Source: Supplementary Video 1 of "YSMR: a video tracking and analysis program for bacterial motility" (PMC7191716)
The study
The authors wrote an open-source Python program that finds bacteria in ordinary microscope videos by their grey value, links their positions from frame to frame in 2D, and calculates measures such as speed, distance travelled, time spent moving, turns and path straightness. They compare it with an existing tracking program.

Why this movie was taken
It is the raw example video for the tracking software. It shows flagellated, rod-shaped Bacillus subtilis strain 168 in LB medium, with no treatment. It is a single grey-scale panel with no tracking overlay; the bacteria appear lighter than the background. No stain or fluorescent marker is mentioned, and the contrast method is not stated. It was taken with a 10x objective and a 30 frames per second camera; at that rate the file's 4985 frames would last about 2 min 46 s, but real-time playback is not confirmed. There is no printed clock or scale bar, and the pixel size is not given.

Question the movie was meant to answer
How do the individual bacteria in a crowded field behave over time, and how does this differ from cell to cell?

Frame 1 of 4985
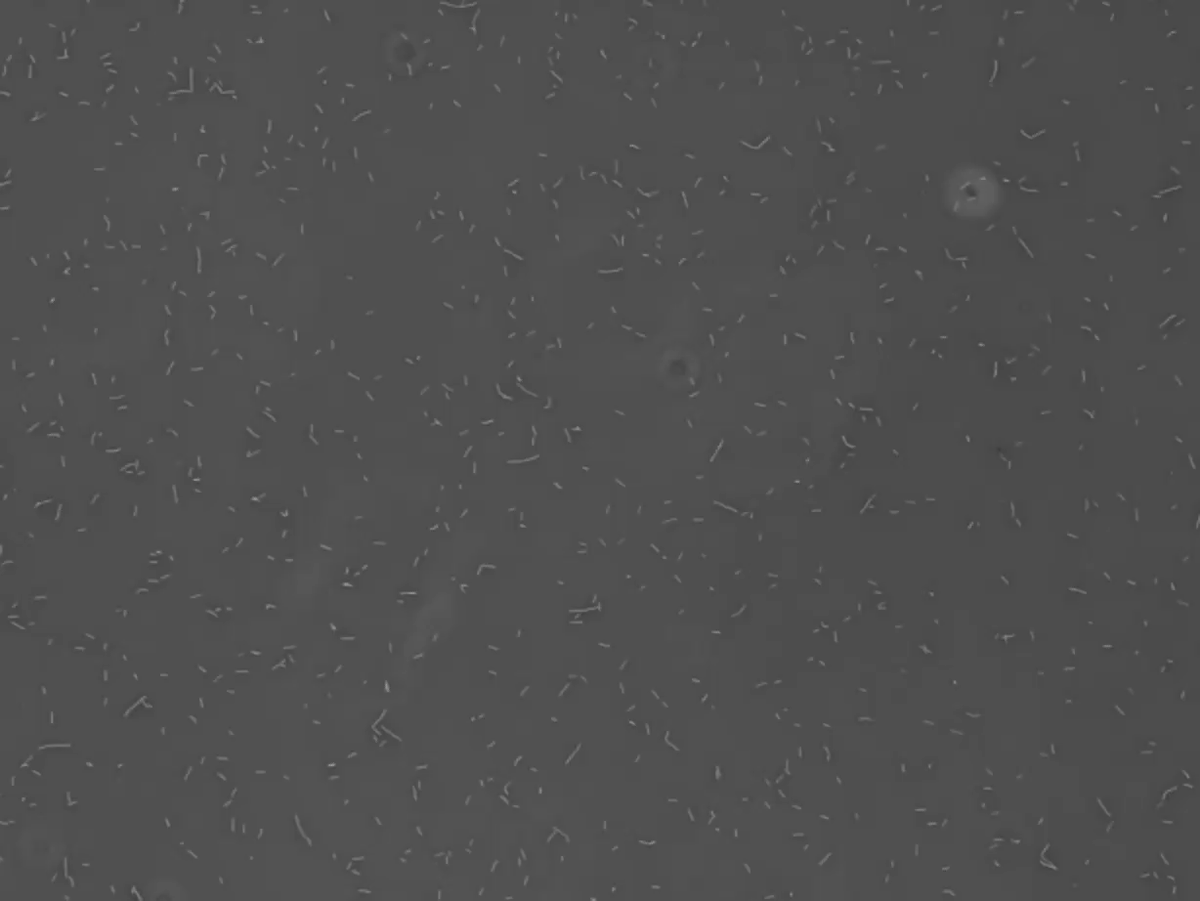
This is a crowded population of Bacillus subtilis 168, hundreds of individual rods in nutrient-rich LB. From other work, each motile cell carries many flagella along its sides, and motors driven mainly by the proton gradient turn these helical filaments (PMC5380961). When the filaments bundle, the cell runs forward; when the bundle loosens, it tumbles and reorients. The chemotaxis proteins set how often this happens. Growing cultures are also known to be mixed: the sigma factor SigD switches on flagellar and cell-separating autolysin genes in some cells, while SigD-off cells remain as non-motile chains. Strain 168 carries a broken swrA gene, so it swims less vigorously than wild strains (PMC3874003), and this probably enlarges the chaining fraction too. The flagella are too thin to see here, so the movie will probe motor activity only through each cell body's displacement and turning.

At the start, most cells are short separate rods, but a minority form units several times longer, some bent sharply into V or L shapes. These kinks probably mark joints between daughter cells that have divided without separating, although touching neighbours could look similar. The rods point in all directions, with no common alignment from flow or collective swimming. The faintest, shortest cells may be tilted or out of focus. One frame cannot show which cells are swimming or which are held at the glass.

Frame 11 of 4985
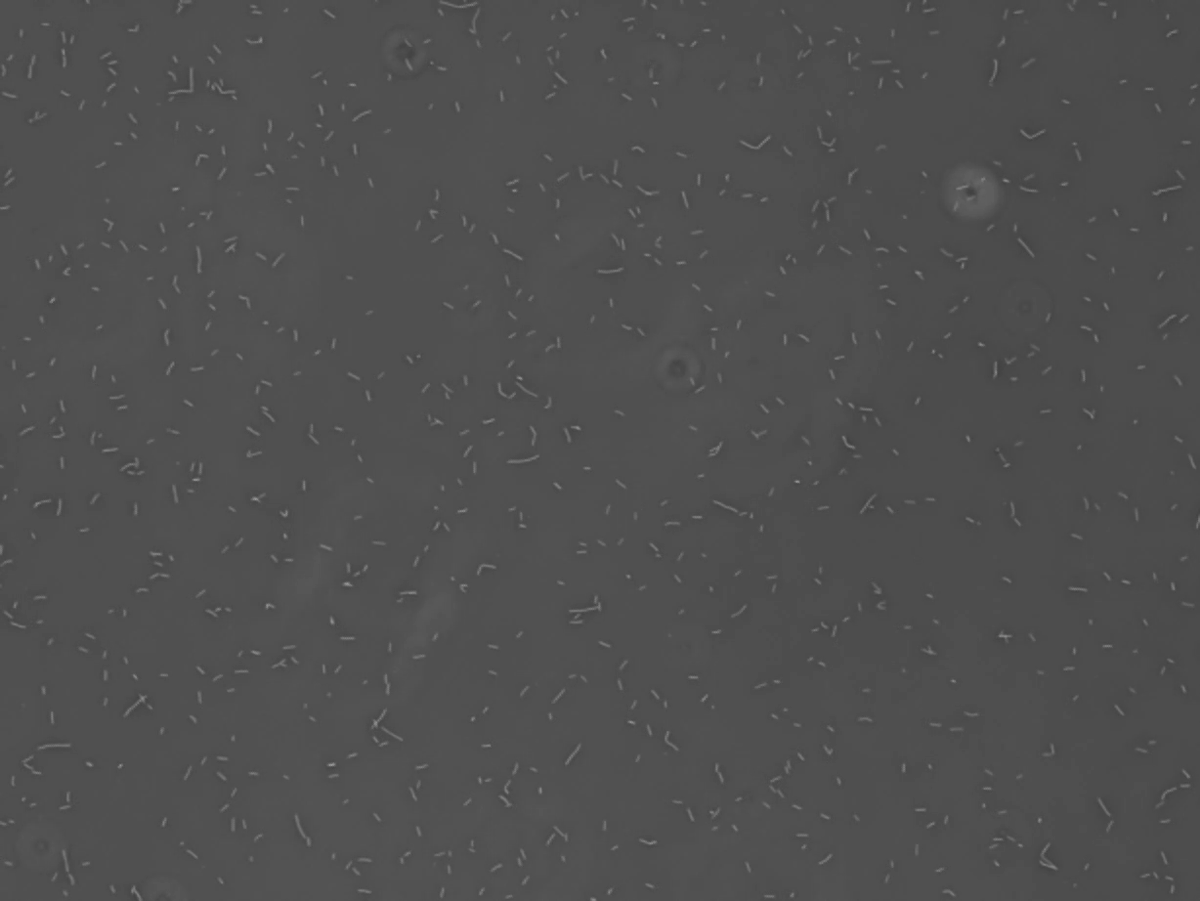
The population already splits into cells that swim and cells that stay put. Over these ten frames (about a third of a second if playback is real time), about four in ten of the short rods shift noticeably and nearly one in five moves more than half a body length, while their neighbours hold position. They move in different directions, so flow cannot be carrying them; flagellar propulsion probably drives the clearest displacements, with Brownian motion adding to the smallest.

Most of the long, bent units, including the wide V and several curved chains, keep their place, angle and shape. That fits non-motile SigD-off chains, but cells stuck to the glass would look the same.

One long unit near the centre changes quickly from a straight rod to a compact, forked shape. It may have folded at a flexible joint between unseparated cells, or a short rod lying end to end with a longer one may have swung alongside it.

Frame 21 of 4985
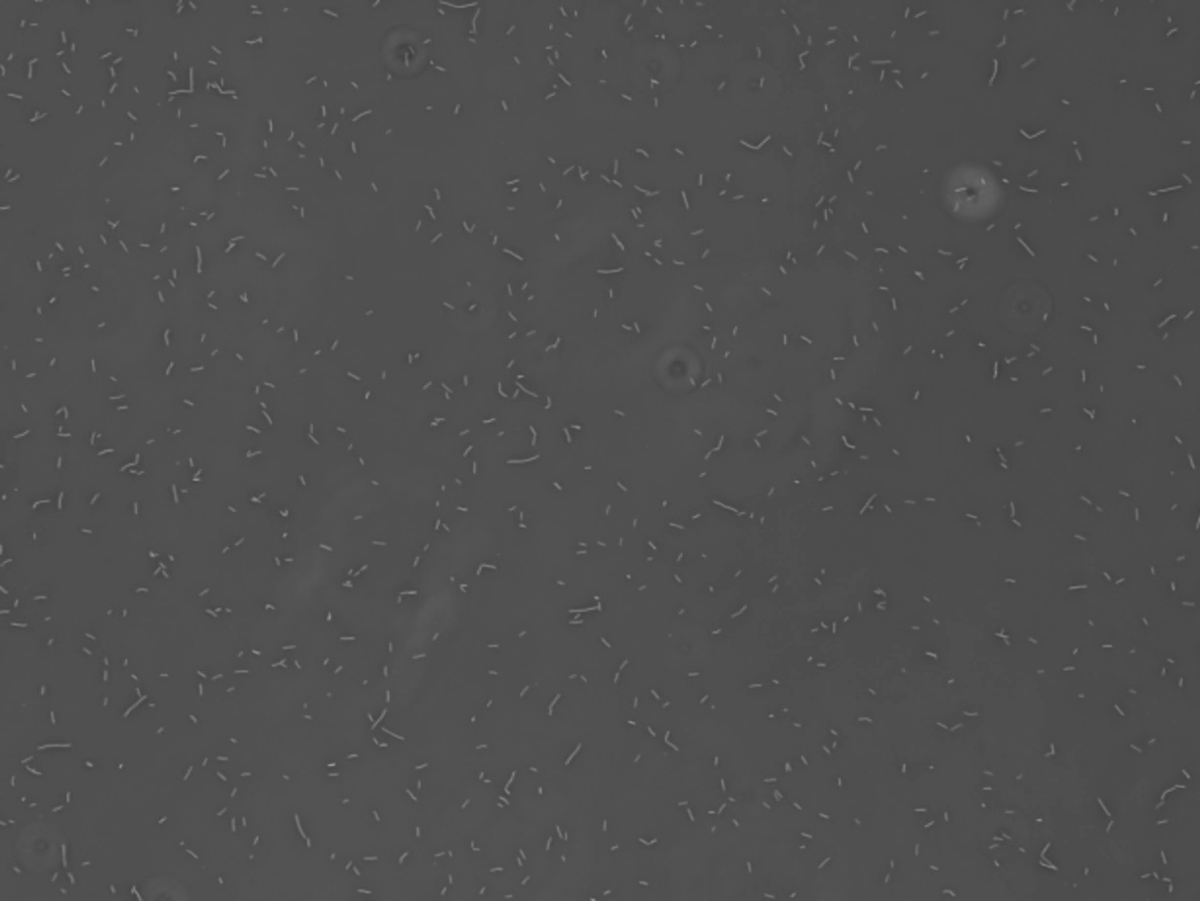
The population keeps its split, and the active cells are mostly travelling while a few turn on the spot. Among the short rods about one in six moves more than half a body length, and only about one in fifty swings through more than 40 degrees while staying near its place. For rods a few micrometres long, Brownian rotation over a third of a second (if real time) should usually be about twenty degrees, so the larger swings probably need flagellar torque, perhaps from tumbling or from a cell tethered to the glass. Few fast swimmers are being missed: hardly any cell lacks a possible partner within about a body length in the next view, so this population seems to swim slowly.

One hooked unit on the left closes into a tight V. Its two arms lay apart as separate rods at the start, so it is two cells in contact turning against each other, not a folding chain. The forked unit near the centre opens into a longer, stepped shape, which could still be a flexible joint or a rod sliding along its neighbour. Loose groups of short rods also bunch up and overlap, more likely chance encounters than adhesion. Most long chains, including the wide V, remain fixed.

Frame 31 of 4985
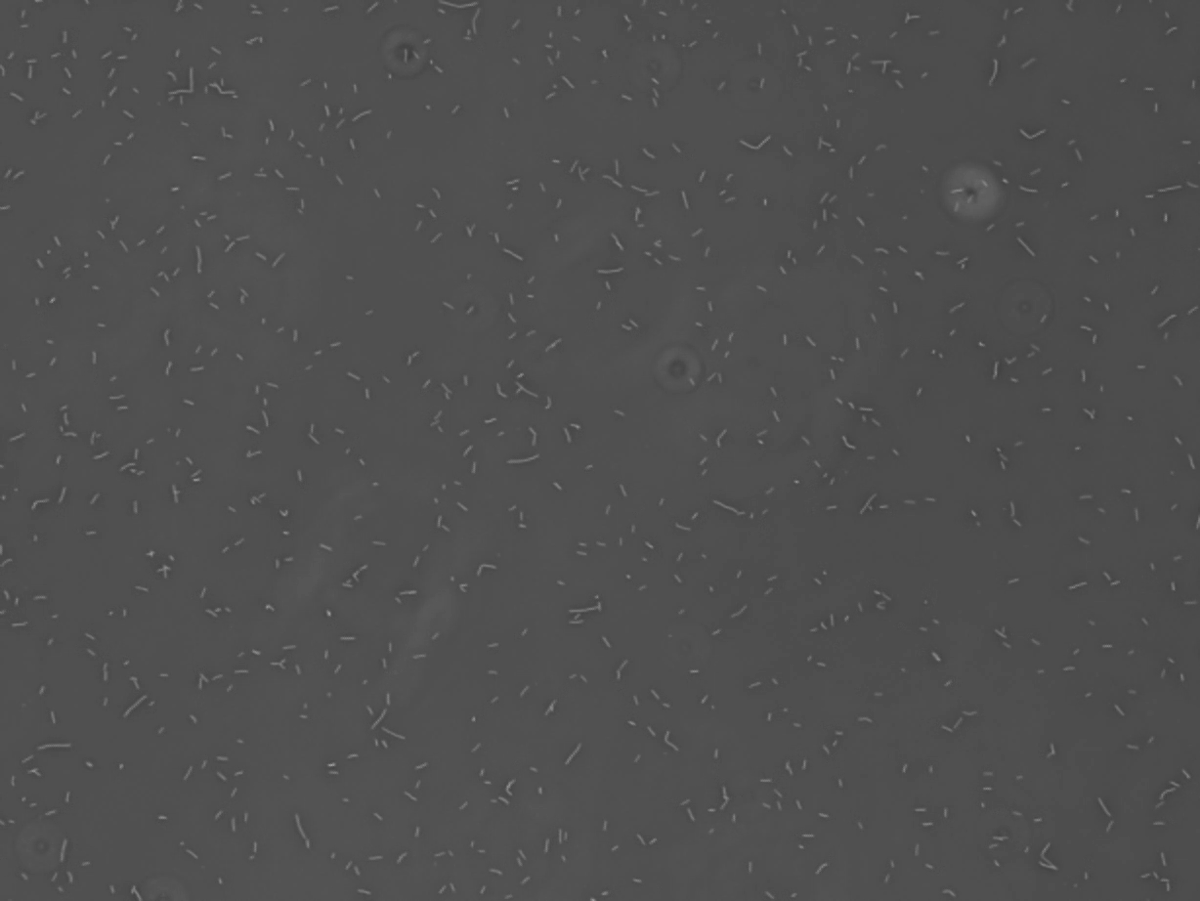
The population stays divided, but this interval shows that some apparent chains are only brief contacts between cells. Near the centre, the unit that was straight, then forked, then stepped loses its lower segment within a few frames, leaving a shorter bent rod and a separate short rod beside it. In B. subtilis, autolysins cut the septal wall over minutes, so a touching cell moving off is likelier than a daughter completing separation. The bent remainder changes its angle as it goes, so a flexible joint between two unseparated cells is still possible there. In the lower part of the field, a long, bent shape draws into a compact, forked form just as fast. A separate rod had approached that bent unit and now slides over it, so this too is a crossing neighbour.

About one in six short rods again moves more than half a body length, and many others turn or shift less. In other work, B. subtilis swims in liquid at about 19 µm per second (PMC7298715). These cells appear slower, at one to two body lengths per second if playback is real time, perhaps because of drag near a surface or weaker flagellation in this strain. The wide V and most long chains stay fixed.

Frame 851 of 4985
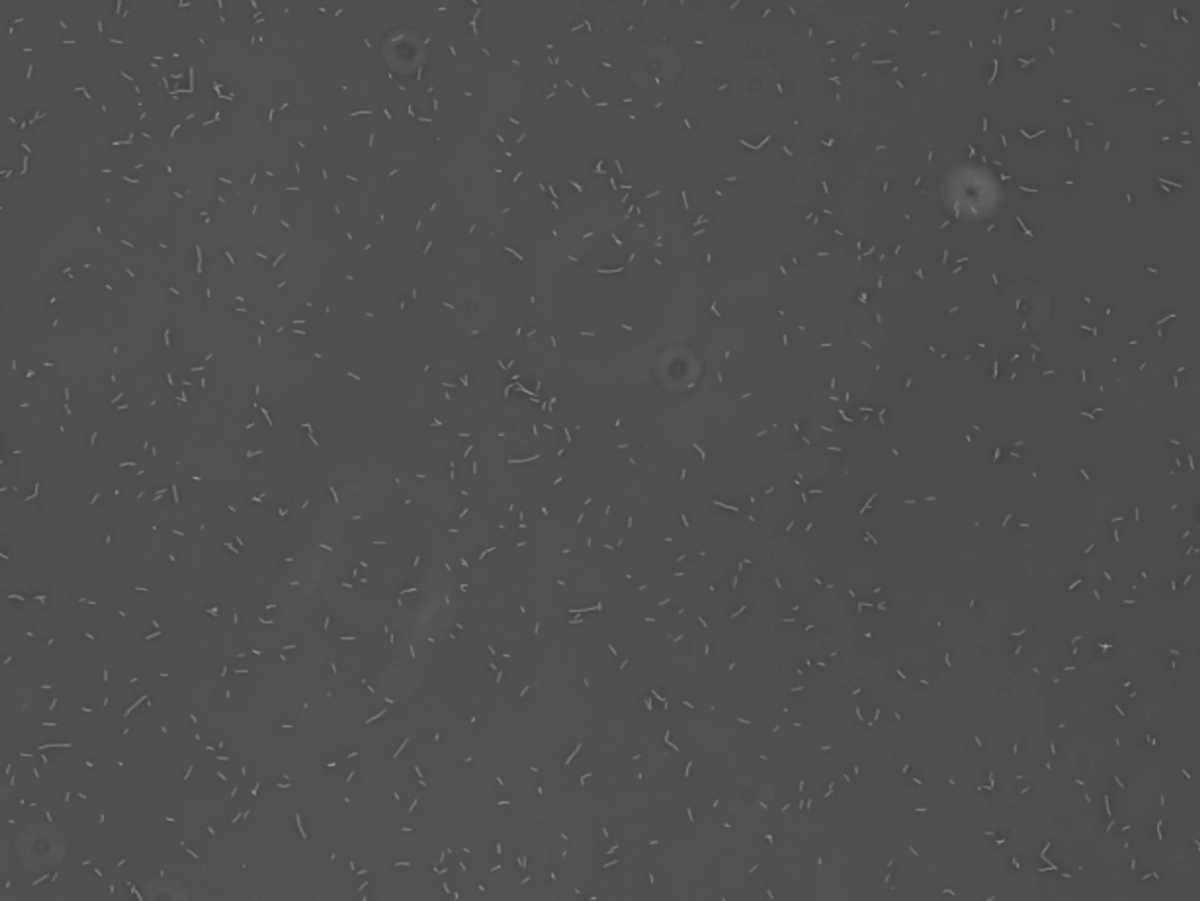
The swimming cells have reshuffled almost completely, while a stationary set has kept its arrangement. Over these 820 frames (about 27 s if real time), roughly a quarter of the short rods that can be followed at any moment run for at least two body lengths within about three seconds, at some 1.5 body lengths per second. Their distance grows almost in proportion to time over the first second, as swimming does and Brownian motion does not. Cell density stays similar, so cells redistribute with no clear gain or loss.

The wide V, the gently curved chains and several straight ones keep their place, angle and length, and about one short rod in five holds its spot too. A free chain should drift and rotate in this time, so these are probably stuck to the glass. One long unit in the lower part of the field shows the contrast: it slips away from its fixed partner, drifts and turns. A few short rods rotate steadily in place, as a cell tethered to the glass and still driven by its motors would. The earlier SigD-off explanation cannot be inferred from stillness alone.

Near the centre, a bent unit has swung against a fixed curved chain, making a fork, and additional short rods surround it. They may be held up by the obstacle or weakly adhering, though chance crowding remains possible.

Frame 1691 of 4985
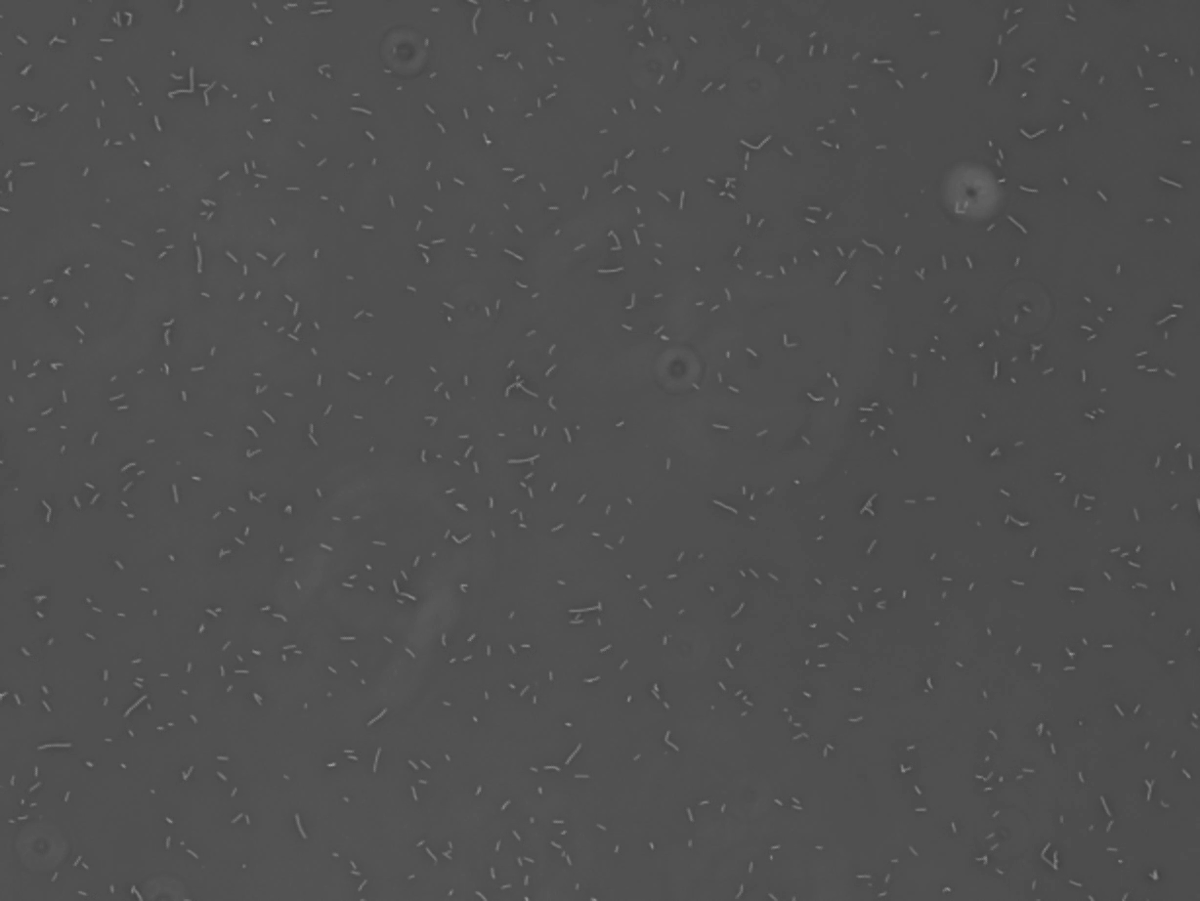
The population keeps both of its states: swimmers have mixed through the field again, while the same anchored cells have held on for another 840 frames (28 s if real time). The wide V and most long chains keep their place, angle and length, as do some short rods, which strengthens the case for attachment to the glass.

Short rods that had crowded around the forked central chain have thinned out, so most were passing or only weakly held. On the left, one anchored rod has a visitor. A rod arrived from above about two seconds before the end, overlapped it, pivoted out as a side branch, and now lies across its tip and is coming away. The anchored rod does not move, so it was only a brief contact.

Not every long unit is fixed. The freed chain in the lower part of the field keeps drifting and rotating without changing length, and a kinked chain near the left edge has drifted and turned as one piece. Both probably lie loose above the glass, jostled by thermal motion and passing swimmers. Another bent shape on the left breaks up into separate short rods within a second, too fast for septal cleavage, so it was probably cells in brief contact.

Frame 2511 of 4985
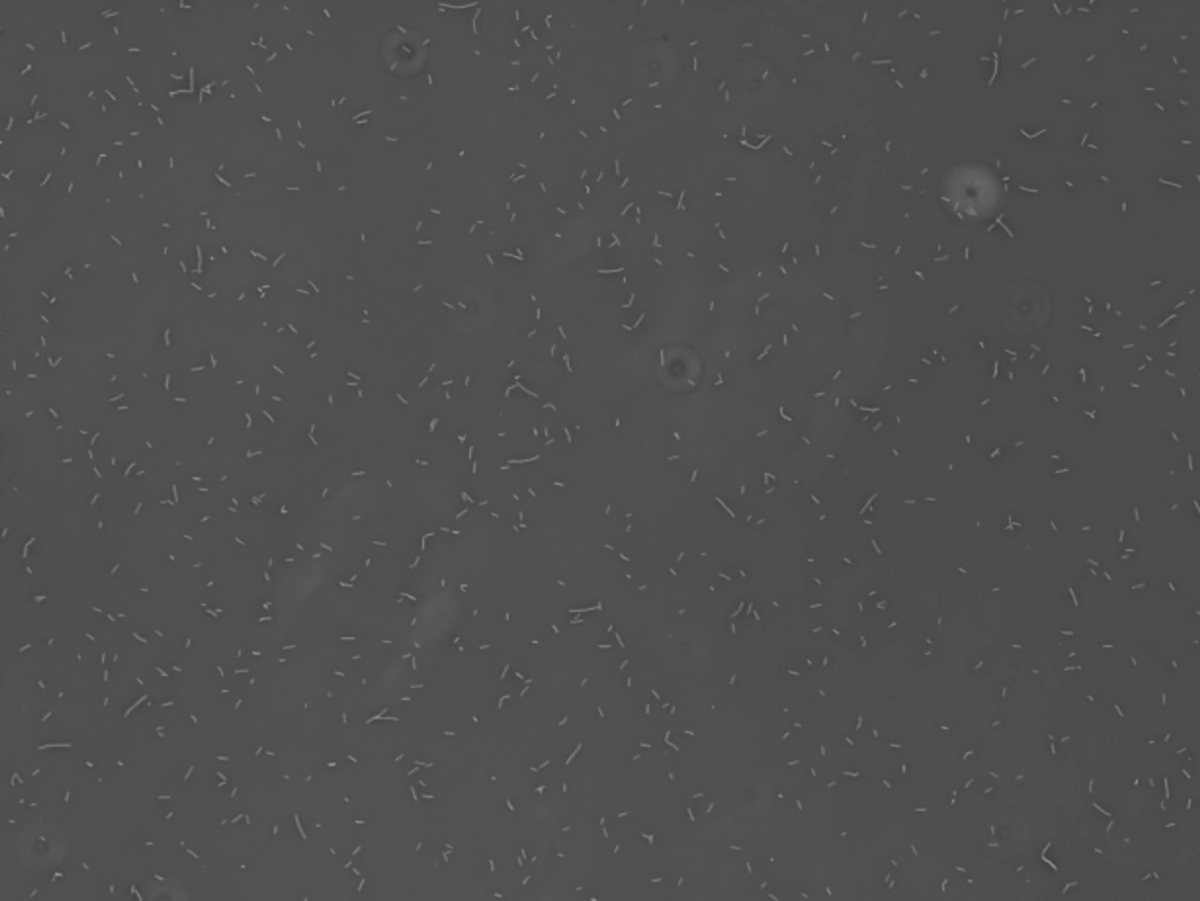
The population is still motile about 84 s into the movie (if real time). Nearly a fifth of the short rods that can be followed are making directed runs, at about 1.4 to 1.5 body lengths per second, so the ion gradient driving their flagella has not run down, though swimming is slightly less common than at the start. The anchored set also persists: the wide V, the central forked chain and most long straight chains keep their place and shape.

The anchored rod on the left is bare again after its visitor left. In the lower part of the field another fixed rod has gained an arm, and the arm is the loose long chain that had been drifting below it. The chain came back, touched the rod at several angles and now rests against it. This branch is therefore a contact between two chains and not new growth. A three-armed unit on the left collapses into separate short rods within the last second, another brief contact rather than septal cleavage.

The kinked unit near the left edge has moved down and rotated to a new spot. It can be followed as one intact chain, turning this way and that as it goes, so it was never firmly attached.

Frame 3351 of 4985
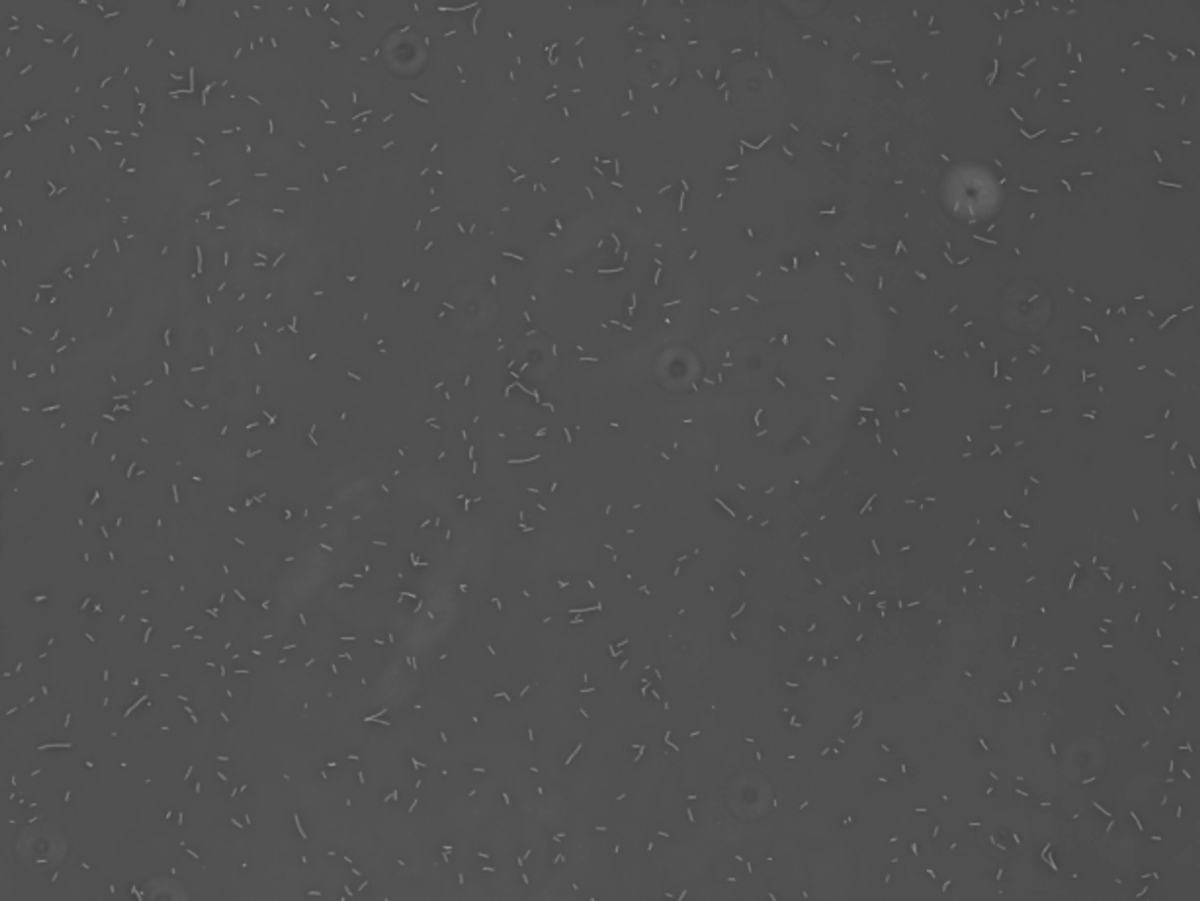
The population stays mixed, with an anchored set that persists while loose chains wander among the swimmers. The wide V, the central forked chain and most long straight chains keep their place after another 840 frames (28 s if real time). A gently curved unit right of centre has shifted by about its own length and turned while keeping its curve. The kinked unit near the left edge has drifted out across the border of the field. These chains were therefore adrift and had not just come loose or broken up. In the lower part of the field, the docked chain keeps swinging against the fixed rod, and the pair now forms a V.

Short rods have reshuffled again at similar density. About a fifth of those that can be followed swim, at about 1.4 body lengths per second, and roughly a third do not move at all. The others jiggle or turn in place. In the last second on the left, two neighbouring rods come together into a crossed shape, a chance encounter that briefly mimics a branched chain.

